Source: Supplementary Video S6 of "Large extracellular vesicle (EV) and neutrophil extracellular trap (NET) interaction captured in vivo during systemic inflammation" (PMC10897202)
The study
The authors use spinning disk confocal intravital microscopy in living, anaesthetised C57BL/6J mice to study large extracellular vesicles (EVs, counted up to 3 µm) and neutrophil extracellular traps in blood vessels, in healthy mice and in mice given LPS to cause systemic inflammation (endotoxemia).

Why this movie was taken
To view several cell types and neutrophil-derived EVs together in liver sinusoids, 6 h after LPS (1 mg/kg, intraperitoneal). Antibodies were injected through the jugular vein: Ly6G, neutrophils (PMNs) and their EVs (green); F4/80, Kupffer cells, the liver macrophages (violet); CD49b ("CD49+" on the title card), platelets (red). Hepatocytes can give dim green autofluorescence. The file has two parts; Part I opens with a title card. Some EVs are shown in blue. Yellow arrows were added by the authors. Objective 63x. A white scale bar is drawn, but its length, the frame interval and the duration are not given in the text available.

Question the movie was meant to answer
How do neutrophils, their EVs, Kupffer cells and platelets behave relative to one another in liver sinusoids during endotoxemia?

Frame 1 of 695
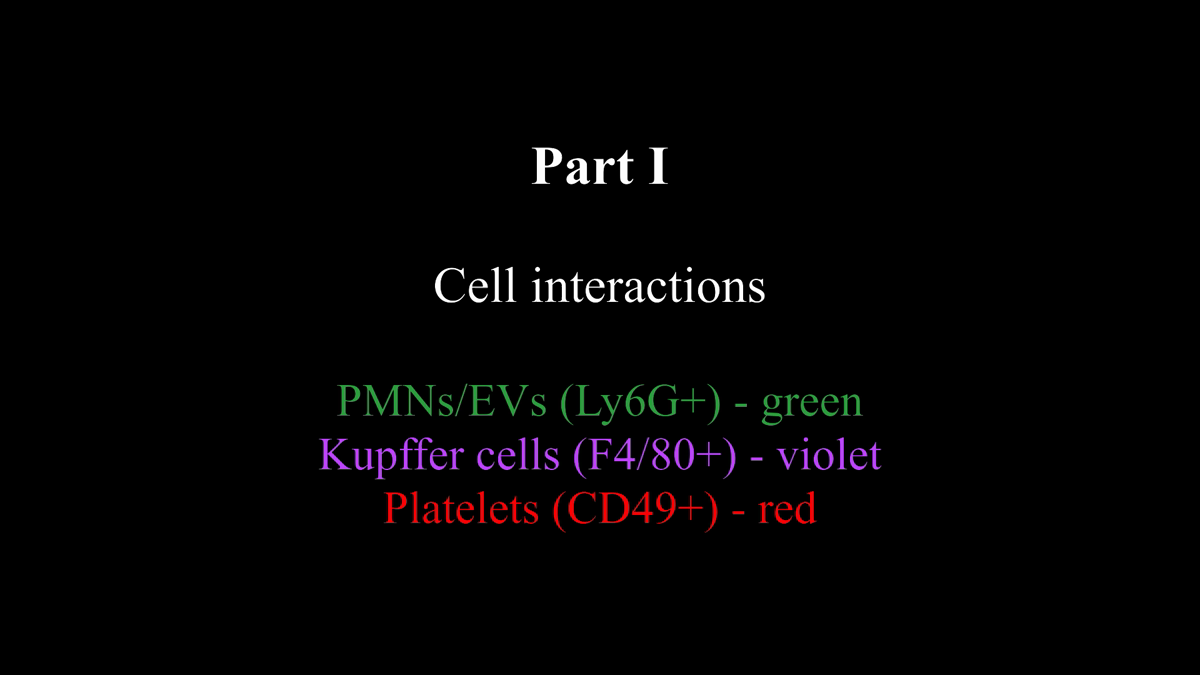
The system is the liver sinusoid, a narrow, slow-flowing capillary lined by fenestrated endothelium and running between plates of hepatocytes. Kupffer cells, marked by F4/80, sit inside the lumen, anchored to the wall, and use scavenger, complement and Fc receptors to pull bacteria, spent cells and vesicles from portal blood. In a healthy liver, neutrophils and platelets mostly pass through, with platelets making brief contacts with Kupffer cells.

LPS changes this. In other endotoxemia studies, TLR4 signalling activates endothelium, macrophages and platelets, and neutrophils become stiffer and stickier. They lodge in sinusoids, partly through CD44 binding hyaluronan, while platelets settle on them and on Kupffer cells, promoting extracellular traps. Activated neutrophils also shed membrane vesicles, which should carry Ly6G and so share the label of their parent cells; size and shape must separate the two. CD49b, an integrin α2 subunit, reports platelets here, though some NK and other cells can carry it.

The experiment asks who touches whom six hours after LPS, and where the neutrophil vesicles go. This opening frame is only the title card for Part I, "Cell interactions", so it shows no tissue; adhesion, flow and vesicle release remain to be seen.

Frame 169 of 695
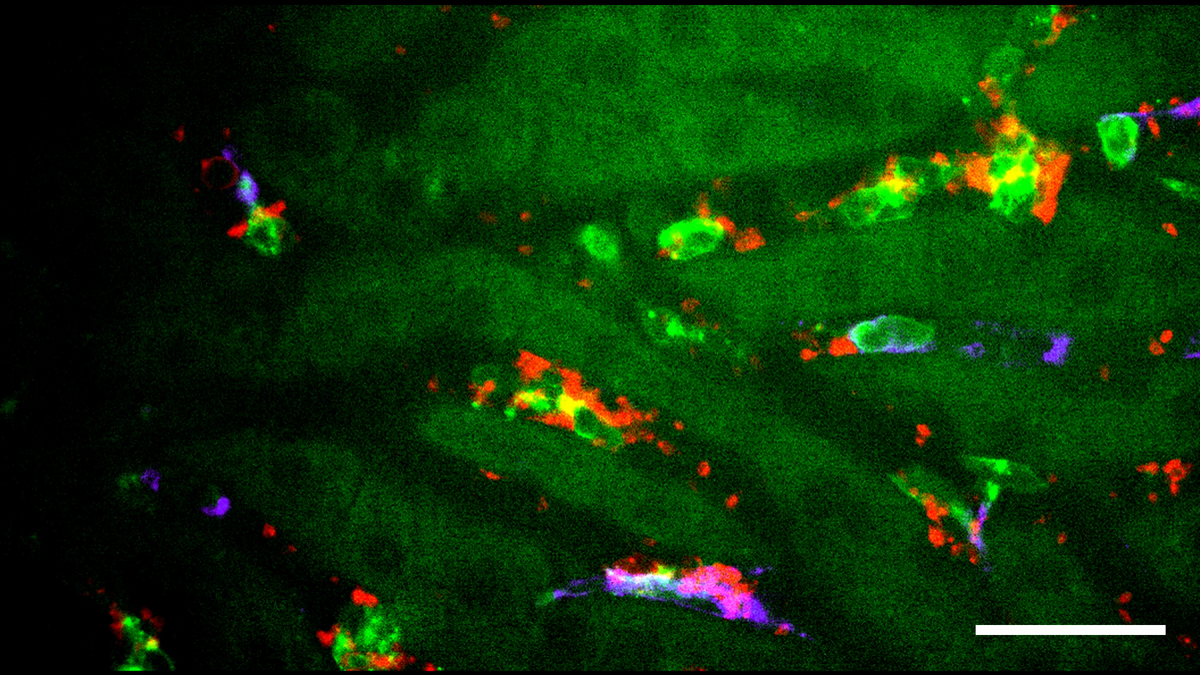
The inflamed sinusoids hold mixed clusters of neutrophils, platelets and Kupffer cells in this first tissue view, the arrangement expected if LPS has made all three adhesive. Ly6G outlines the surfaces of neutrophils lying between plates of dimly autofluorescent hepatocytes, and several are elongated along the channel, probably squeezed by its narrow bore. Platelets are mostly gathered against neutrophils, some in clumps large enough to narrow the lumen, while others lie singly. In other endotoxemia work, P-selectin–PSGL-1 and integrin bonds hold such aggregates together.

One neutrophil is bordered by F4/80 along its flank, with platelets at its end, so it probably rests against a Kupffer cell. Another Kupffer cell, stretched along its sinusoid, carries platelets and Ly6G signal, which could mean surface capture, uptake or simple overlap in depth. Small Ly6G spots near the clusters are candidate vesicles, though thin neutrophil processes could look alike. A single view cannot show which contacts are stable.

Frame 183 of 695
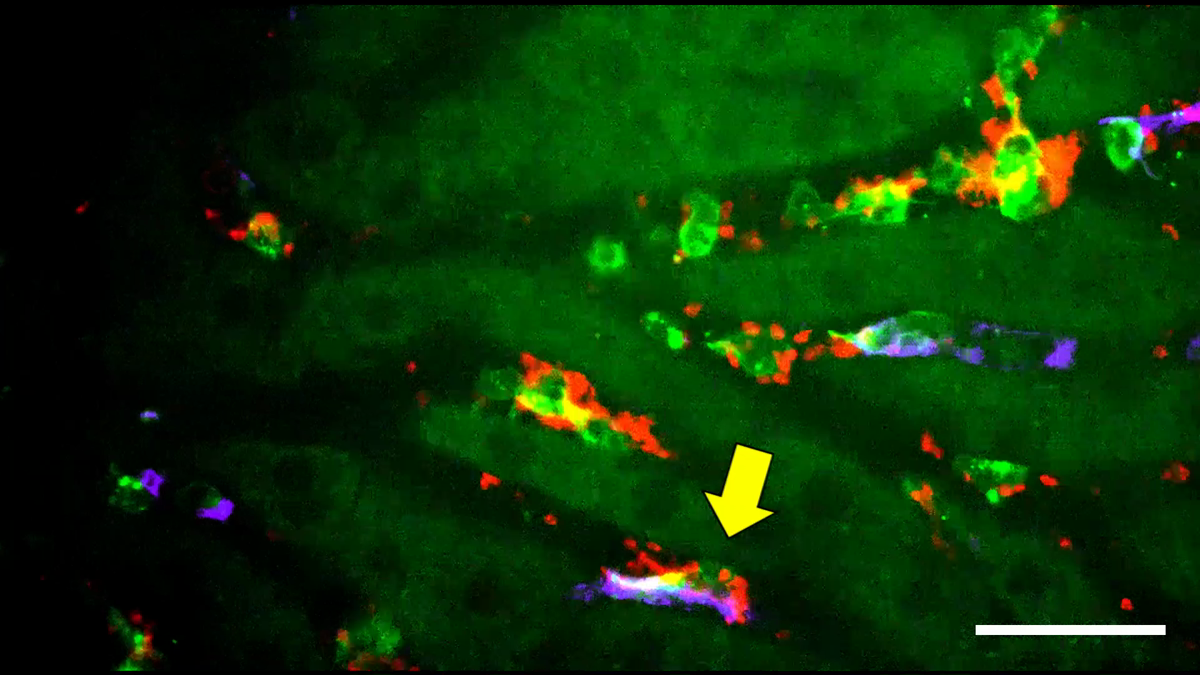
The clusters hold together as neutrophils, platelets and Kupffer cells keep their places in the sinusoids. These contacts are therefore firm over this stretch, although without a known frame interval they cannot be compared in duration with the brief platelet touches expected in healthy liver. The large neutrophil–platelet aggregate stays lodged, while several single platelets appear or vanish, probably carried by residual flow.

The Kupffer cell marked by the authors still holds platelets and Ly6G signal. Its broad platelet–F4/80 overlap resolves into platelets around a faint Ly6G-positive body, which favours surface contact, perhaps with a captured neutrophil, over uptake of platelets. Its slender processes disappear from view, but retraction is uncertain: structures change together in separate sinusoids, so the focal depth may be shifting.

The same caution applies to the neutrophil that emerges with platelets around it in the central channel. Beside it, the Kupffer-associated neutrophil gains more F4/80 overlap and a Ly6G-positive extension toward neighbouring platelets. That could be active spreading, or a deeper part of an existing contact; vesicle release is not established.

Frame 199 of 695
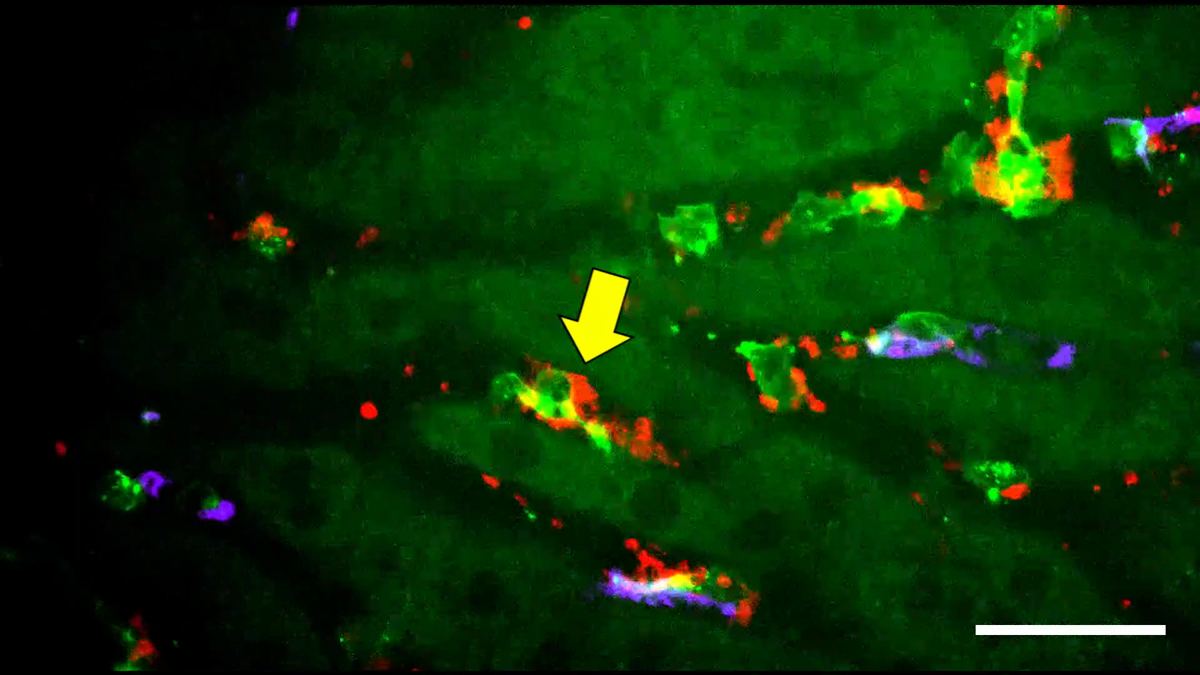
The neutrophils are remodelling their shape while staying lodged, so at least some are actively motile in the sinusoid. The central neutrophil changes step by step from an elongated, platelet-rimmed body to a wedge and then a broader form, while its platelets gather along the flank and end away from its Ly6G-bright corner. This continuity favours true reshaping over the focal shift suspected earlier. In other inflamed vessels, platelets bind PSGL-1 clustered at the neutrophil's trailing end; a similar polarity is possible here, though little net travel shows. A neighbouring neutrophil flattens from oval to angular and keeps fewer platelets, so some contacts are reversible.

The authors now mark a neutrophil–platelet aggregate whose platelet cover loosens without dispersing. Kupffer cells stay anchored with their partners. Near the central neutrophil, a Ly6G-positive body dwindles to specks, which could be fragmentation into vesicles or a thin neutrophil process leaving the focal plane; no budding is seen.

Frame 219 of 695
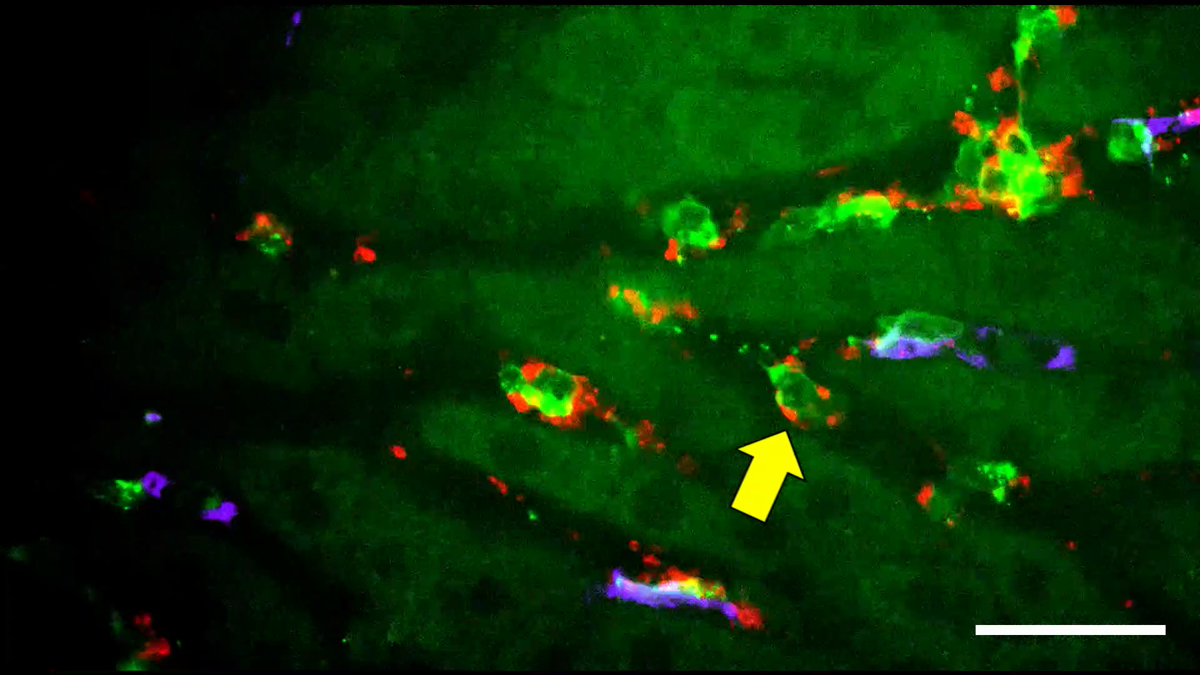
The central neutrophil, now marked by the authors, shifts a little along its sinusoid and leaves membrane behind. Its Ly6G-bright corner points back to where it lay, so that corner is the trailing end. The corner frays into several short, beaded prongs; beads then separate from it and stay in place while the cell withdraws, so a gap opens between them and the body, with a fine Ly6G thread still pointing back across it. These beads join a line with spots that were already there. Retraction fibres and the migrasomes that form on them would look like this, and Ly6G-positive migrasomes from neutrophils have been reported in mouse liver vessels [PMC11473597]. This weakens my earlier suggestion that platelets mark the rear; they now dot much of the cell's edge.

The neighbouring aggregate compacts: platelets ring its neutrophils while its platelet tail thins and its Ly6G strand dwindles. A neutrophil in the upper channel rounds and regains platelets, so its earlier loss was not lasting. Another neutrophil–platelet group emerges blurred, then sharpens, probably entering the focal plane. Kupffer cells stay anchored, although one loses part of its overlying platelet strand.

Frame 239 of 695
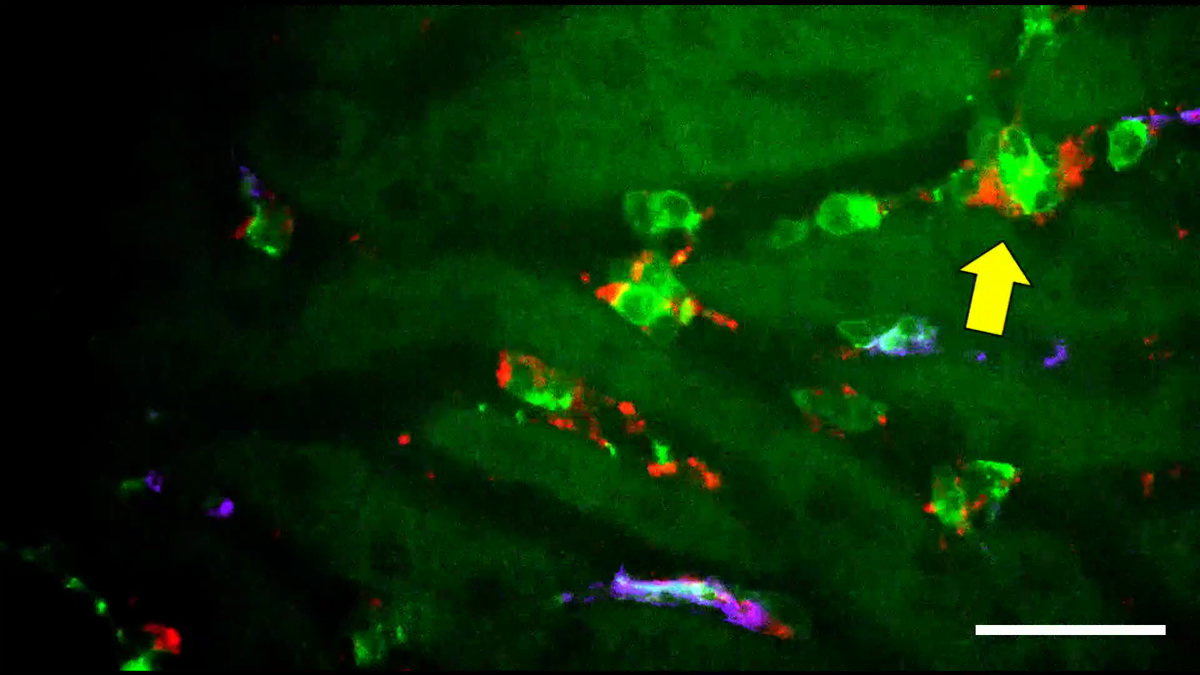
The central neutrophil keeps moving along its sinusoid, stretching away from its Ly6G-bright rear. Midway, platelets crowd that rear while the advancing end is nearly bare, which revives the platelet-at-the-tail polarity I had discounted. It then fades to a faint outline with fewer platelets, and the Ly6G spots behind it disappear. Because neutrophils and platelets in separate channels sharpen at the same time, drift in depth probably contributes, so loss of platelets or clearance of vesicles is not established.

The neutrophil beside the large aggregate rounds up and loses most of its platelet cover. Its faint tail narrows and becomes a separate Ly6G-outlined body, about half a neutrophil wide. This could be a shed fragment, but it looks large for a vesicle, and a second, partly sectioned neutrophil is as likely.

The large aggregate, now marked, stays lodged with its platelets in fewer, denser masses. The aggregate that had compacted loosens again into a platelet strand. Kupffer cells remain anchored; the marked one earlier loses most overlying platelets but keeps its Ly6G signal.

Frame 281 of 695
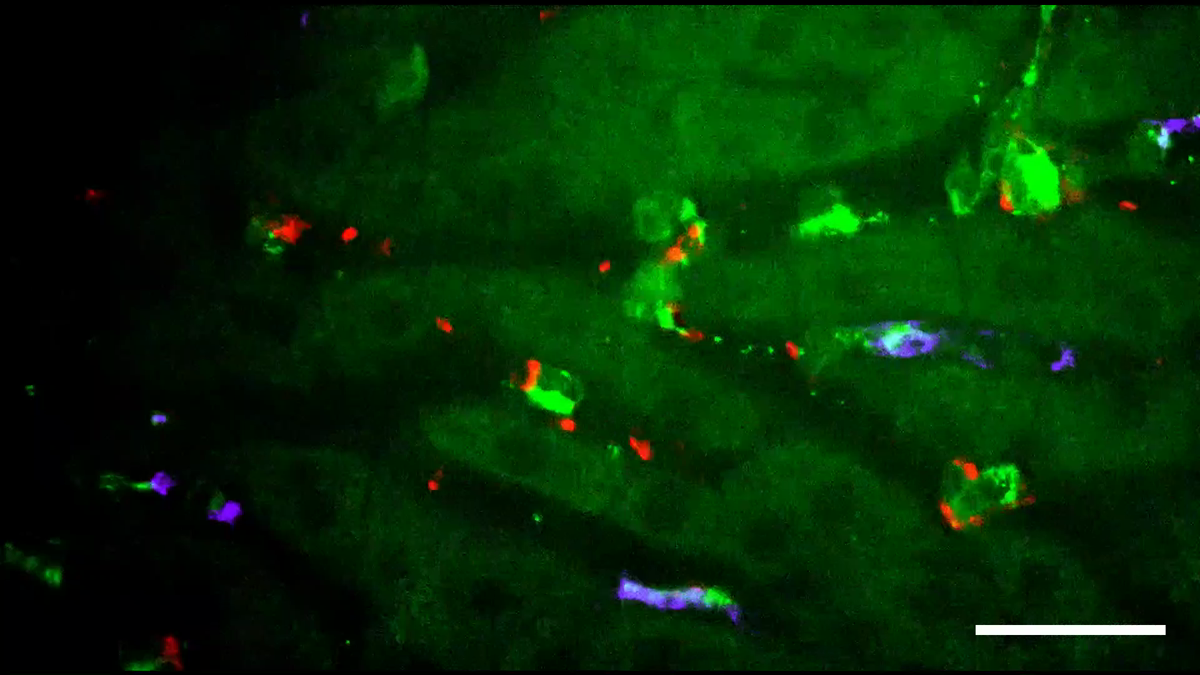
Neutrophils stay held in the sinusoids, and a line of Ly6G-positive particles comes back into view where the central neutrophil earlier left its membrane. Late in the interval the spots sharpen one by one and lie, once tissue drift is allowed for, within a small fraction of a cell width of the trail that had faded. They were therefore not cleared when they disappeared; they went out of focus, and they are probably beads of membrane fixed to the sinusoid wall. The neutrophil against the Kupffer cell first extends toward this line, with a platelet at its tip, and its outline then breaks into puncta; F4/80 stays beside these, but uptake is not shown.

The separate Ly6G body near the large aggregate reconnects to its neutrophil, so it was probably a lobe or a touching cell rather than a shed fragment. That neutrophil then flattens, with fine specks at its far end.

The large aggregate loses most visible platelets while its neutrophils remain, so thick platelet cover may not be needed to hold them. Platelets gather on one other neutrophil, but platelet-positive area across the field falls by more than half, so depth drift or bleaching may explain part of the loss. The formerly central neutrophil shrinks to its Ly6G-bright end and vanishes, either migrating or leaving focus.

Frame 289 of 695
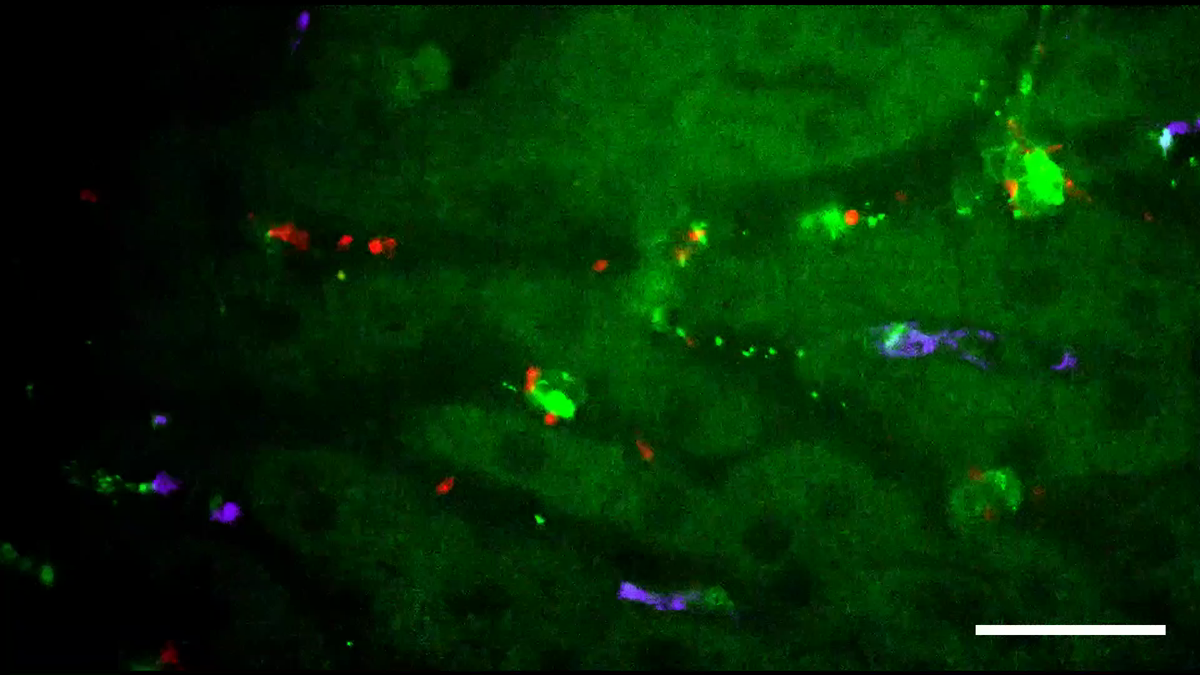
The row of Ly6G-positive particles is anchored in the sinusoid: its spots keep nearly the same positions and spacing, while a platelet touching the row disappears early on. Loose vesicles should drift with plasma, so these are probably held by the endothelial surface or strung on a membrane tether too thin to resolve. At least part of the row was left by the neutrophil that withdrew here earlier, so it has outlasted that cell's presence. As the neutrophil at the far end of the row fades, its Ly6G-bright corner gives way to spots in line with the others, which fits membrane left along the same adhesion track, although this second deposit is not seen forming. The Kupffer cell beside the row loses its adjacent Ly6G puncta and shows more of its forked processes, without clearing the row.

The strand above the large aggregate also becomes more beaded, as does Ly6G material next to a small F4/80-positive body. A platelet appears against a neutrophil that lacked one, probably captured from flow. Several neutrophils and a Kupffer cell dim together, so focal drift can explain much of that loss, including the fading platelets on one neutrophil.

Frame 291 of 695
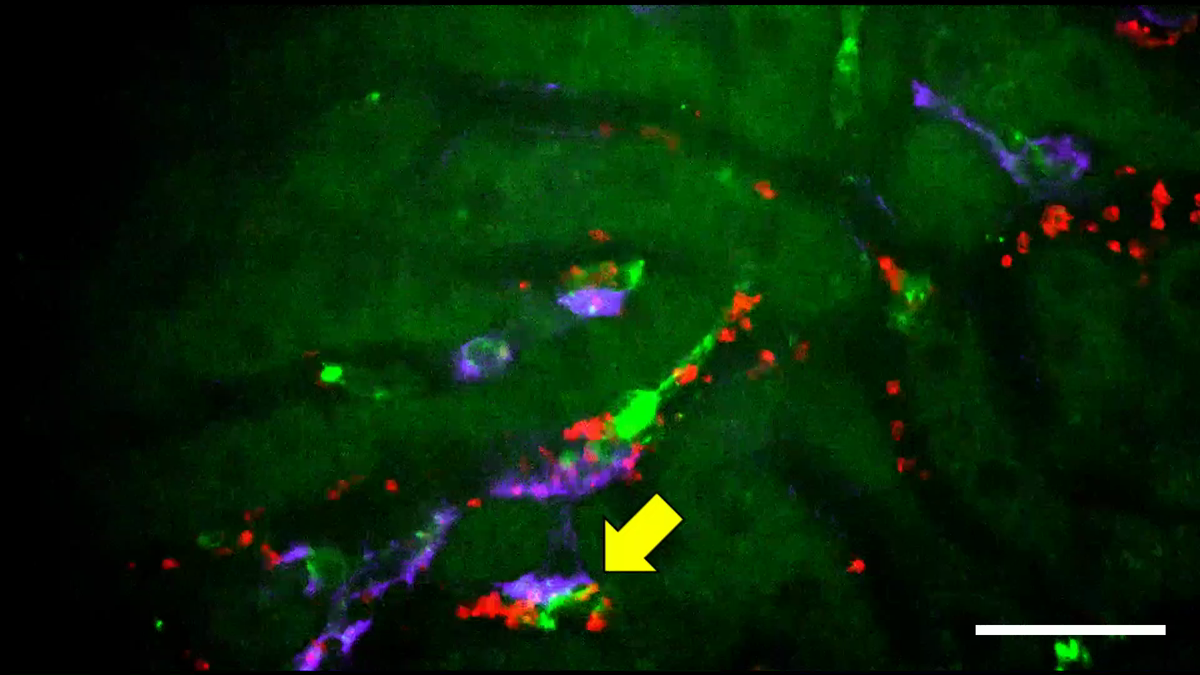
The movie has moved to a different stretch of liver, with a new sinusoid layout, so the contrast with the last view reflects place, not a response over time.

Here Kupffer cells act as hubs where neutrophils and platelets collect, more extensively than before. The Kupffer cell marked by the authors has a Ly6G-positive band pressed along one side and a platelet clump beyond it, probably a flattened neutrophil caught in a three-way contact. A faint F4/80 process links it to a larger Kupffer cell studded with platelets and small Ly6G bodies. Beside that cell, a strongly Ly6G-positive neutrophil draws out into a long, platelet-dotted tail along the channel, which could be a retracting rear or a cell stretched by flow.

Another Kupffer cell forms an F4/80 ring around a faint interior edged with Ly6G. Engulfment of a neutrophil or fragment is possible, but a section through a wrapping contact looks similar. One frame cannot show which contacts last.

